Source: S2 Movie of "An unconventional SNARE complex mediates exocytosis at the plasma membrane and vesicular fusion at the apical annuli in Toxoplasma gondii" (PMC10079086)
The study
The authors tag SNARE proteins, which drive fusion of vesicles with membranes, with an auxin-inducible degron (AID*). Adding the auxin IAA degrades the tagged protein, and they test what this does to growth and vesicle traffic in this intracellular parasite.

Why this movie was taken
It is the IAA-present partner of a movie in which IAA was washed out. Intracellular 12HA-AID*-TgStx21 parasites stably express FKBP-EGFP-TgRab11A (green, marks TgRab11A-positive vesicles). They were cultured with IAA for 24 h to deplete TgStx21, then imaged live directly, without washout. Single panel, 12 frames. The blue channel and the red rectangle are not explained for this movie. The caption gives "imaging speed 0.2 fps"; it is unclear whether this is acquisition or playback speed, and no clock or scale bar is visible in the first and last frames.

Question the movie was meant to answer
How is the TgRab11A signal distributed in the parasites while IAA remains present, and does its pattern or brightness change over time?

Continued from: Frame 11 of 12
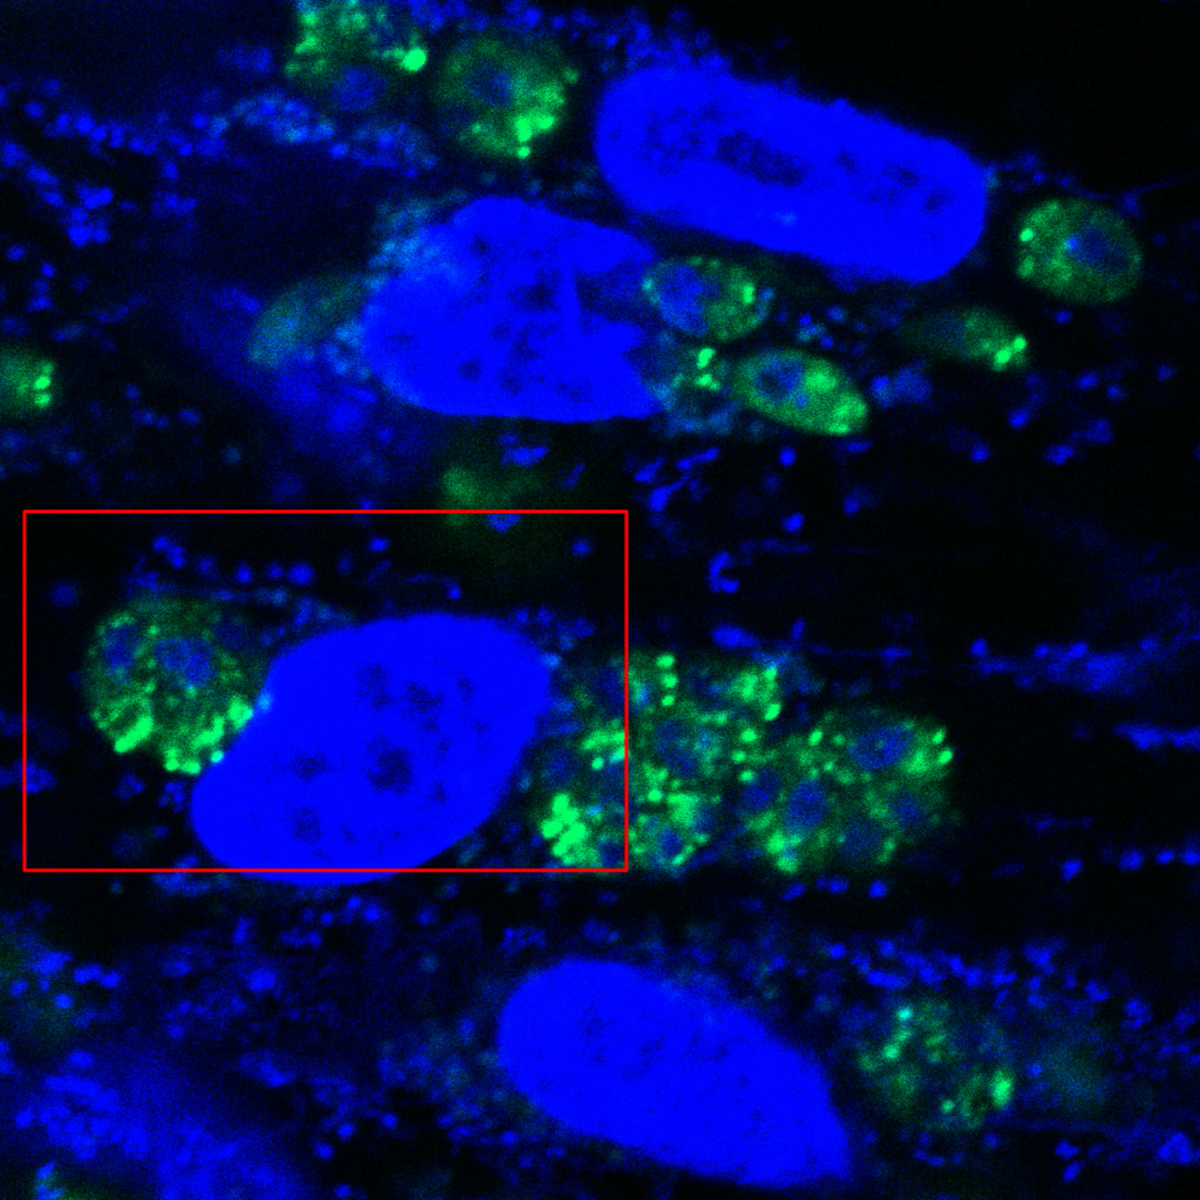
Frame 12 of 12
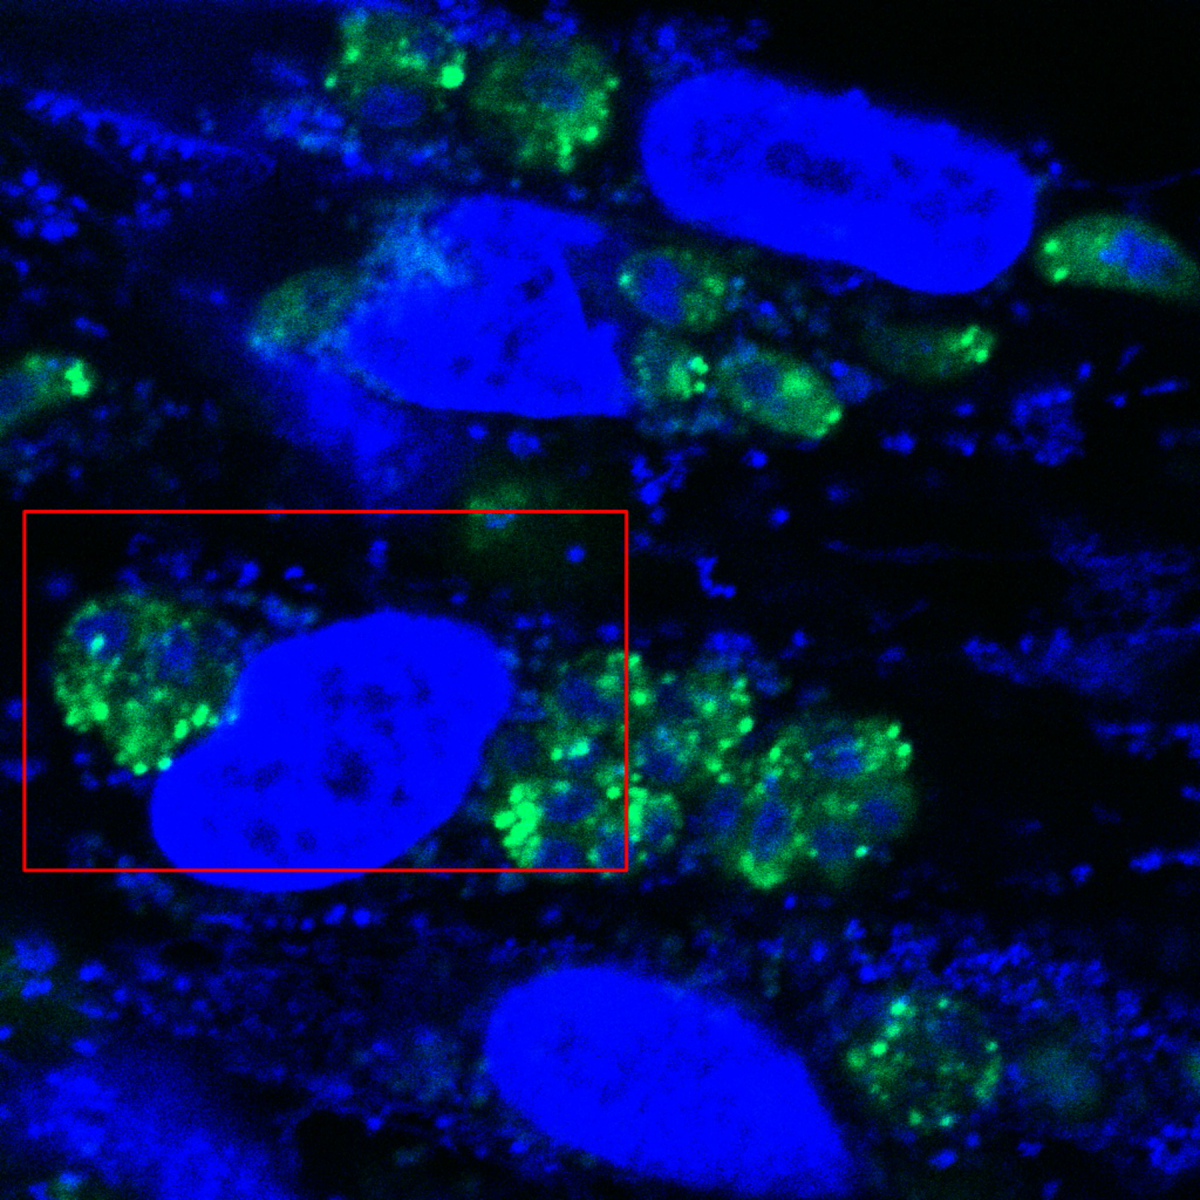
The parasites end the movie with TgRab11A still clustered near their periphery and no general dispersal into the cytoplasm. In the boxed vacuole, the dense rows have broken into separate puncta over a more diffuse inner signal, so last frame's regrouping was temporary or plane-dependent; the vacuole also turned part of the way back, and its cap stays faint. The large group keeps its multi-spot corner clump as its host cell carries it along, while the uppermost parasites move the opposite way with theirs. The lower vacuole's clump has given way to puncta scattered around its rim. The parasite beyond the upper host nucleus is elongated again with its spots at the same end, so its round profile was probably a passing reorientation.

The middle host nucleus's notch has become a straight oblique edge, suggesting a fold or tilted section as well as parasite pressure.

Over the whole movie the boxed vacuole and large group dimmed by about 15 percent, but the share of marker in puncta hardly changed. In the washout partner the parasites begin with similar clusters, then lose most of them in the last four frames as the cytoplasm brightens. Clusters that persist under IAA and dissolve after its removal strengthen the reading of vesicles held before fusion without TgStx21. Steady recycling remains possible, and untreated parasites are still needed.

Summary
Toxoplasma parasites use TgRab11A vesicles to deliver material to their surface, and other work links Rab11A to dense-granule secretion and daughter-cell completion (PMC7255593, PMC2622761). SNAREs complete the delivery by fusing vesicle and target membranes. After 24 h in IAA, TgStx21 should be largely gone, though this movie does not show its loss.

From frame 1, the parasites hold TgRab11A in puncta and coarse clumps, mostly near their periphery, over a weak diffuse pool. The boxed vacuole carries a long arc of puncta and an opposite cap, and turns by about 70–80 degrees between frames 1 and 8, so its arc moves from the side facing away from the host nucleus to the contact with it. The arc lasts; the cap fades by more than half between frames 8 and 11. In the large neighbouring group, a corner cluster persists through frame 12, compact in frame 7 and multi-spotted later. Several other large clumps shrink or break up, partly through focal change.

Host nuclei travel about one nuclear length, carrying vacuoles along. Five-second intervals would make that implausibly fast, so 0.2 fps is probably playback speed. True times are unknown, and frames this sparse show lasting sites, not individual vesicles.

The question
While IAA remains, the parasites keep TgRab11A as punctate, mostly peripheral clusters from frame 1 to frame 12. They neither clear these clusters nor disperse them generally into the cytoplasm. The share of signal in puncta stays near 0.2 in the boxed vacuole and near 0.16 in the large group. Brightness falls slowly, by about 15 percent in both; the brightest spots are saturated, so their loss may be underestimated, and bleaching or focus could explain it.

The washout partner starts with the same kind of clusters, but between frames 8 and 10 the punctate share drops by about a third in its boxed four-parasite vacuole, while the cytoplasm there brightens by about 40 percent. This contrast ties lasting clusters to continued IAA, and fits vesicles held before fusion without TgStx21. It does not prove a fusion block: it rests on one movie each, and no membrane marker or untreated parasites are shown. Disrupting actin also gives confined Rab11A clusters in other work (PMC7255593), so clustering alone does not identify the failed step.

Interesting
1. The host nucleus beside the boxed vacuole brightens about 2.5-fold between frames 1 and 4 and continues rising toward saturation, and parasite nucleus-like pockets become clear by frames 7–9. Host nuclei brighten in the washout partner too. A live DNA dye is probably still loading, and could stress the cells, although TgRab11A disperses only in the washout movie. Fairly sure of loading; focus might contribute. Test with a pre-loaded dye, a nuclear reporter and dye-free controls.

2. The boxed vacuole contains two or three nucleus-like pockets without clear borders between parasites (frames 7–12), and hardly enlarges. Daughter separation or growth may be impaired, but borders are unlabelled, so confidence is low. Test with inner-membrane-complex and plasma-membrane markers, electron microscopy and timed parasite counts, with and without IAA.

3. The boxed vacuole and its host nucleus travel together throughout, yet the vacuole rotates by up to about 80 degrees and then part of the way back, while the middle nucleus slides one way by frame 7 and back by frame 12, ending deformed. Host cytoskeleton may move nuclei and roll the vacuoles beside them. The shared movement and rotation are clear; the mechanism is a guess. Test with host microtubule or actin disruption, LINC-complex knockdown and uninfected cells.

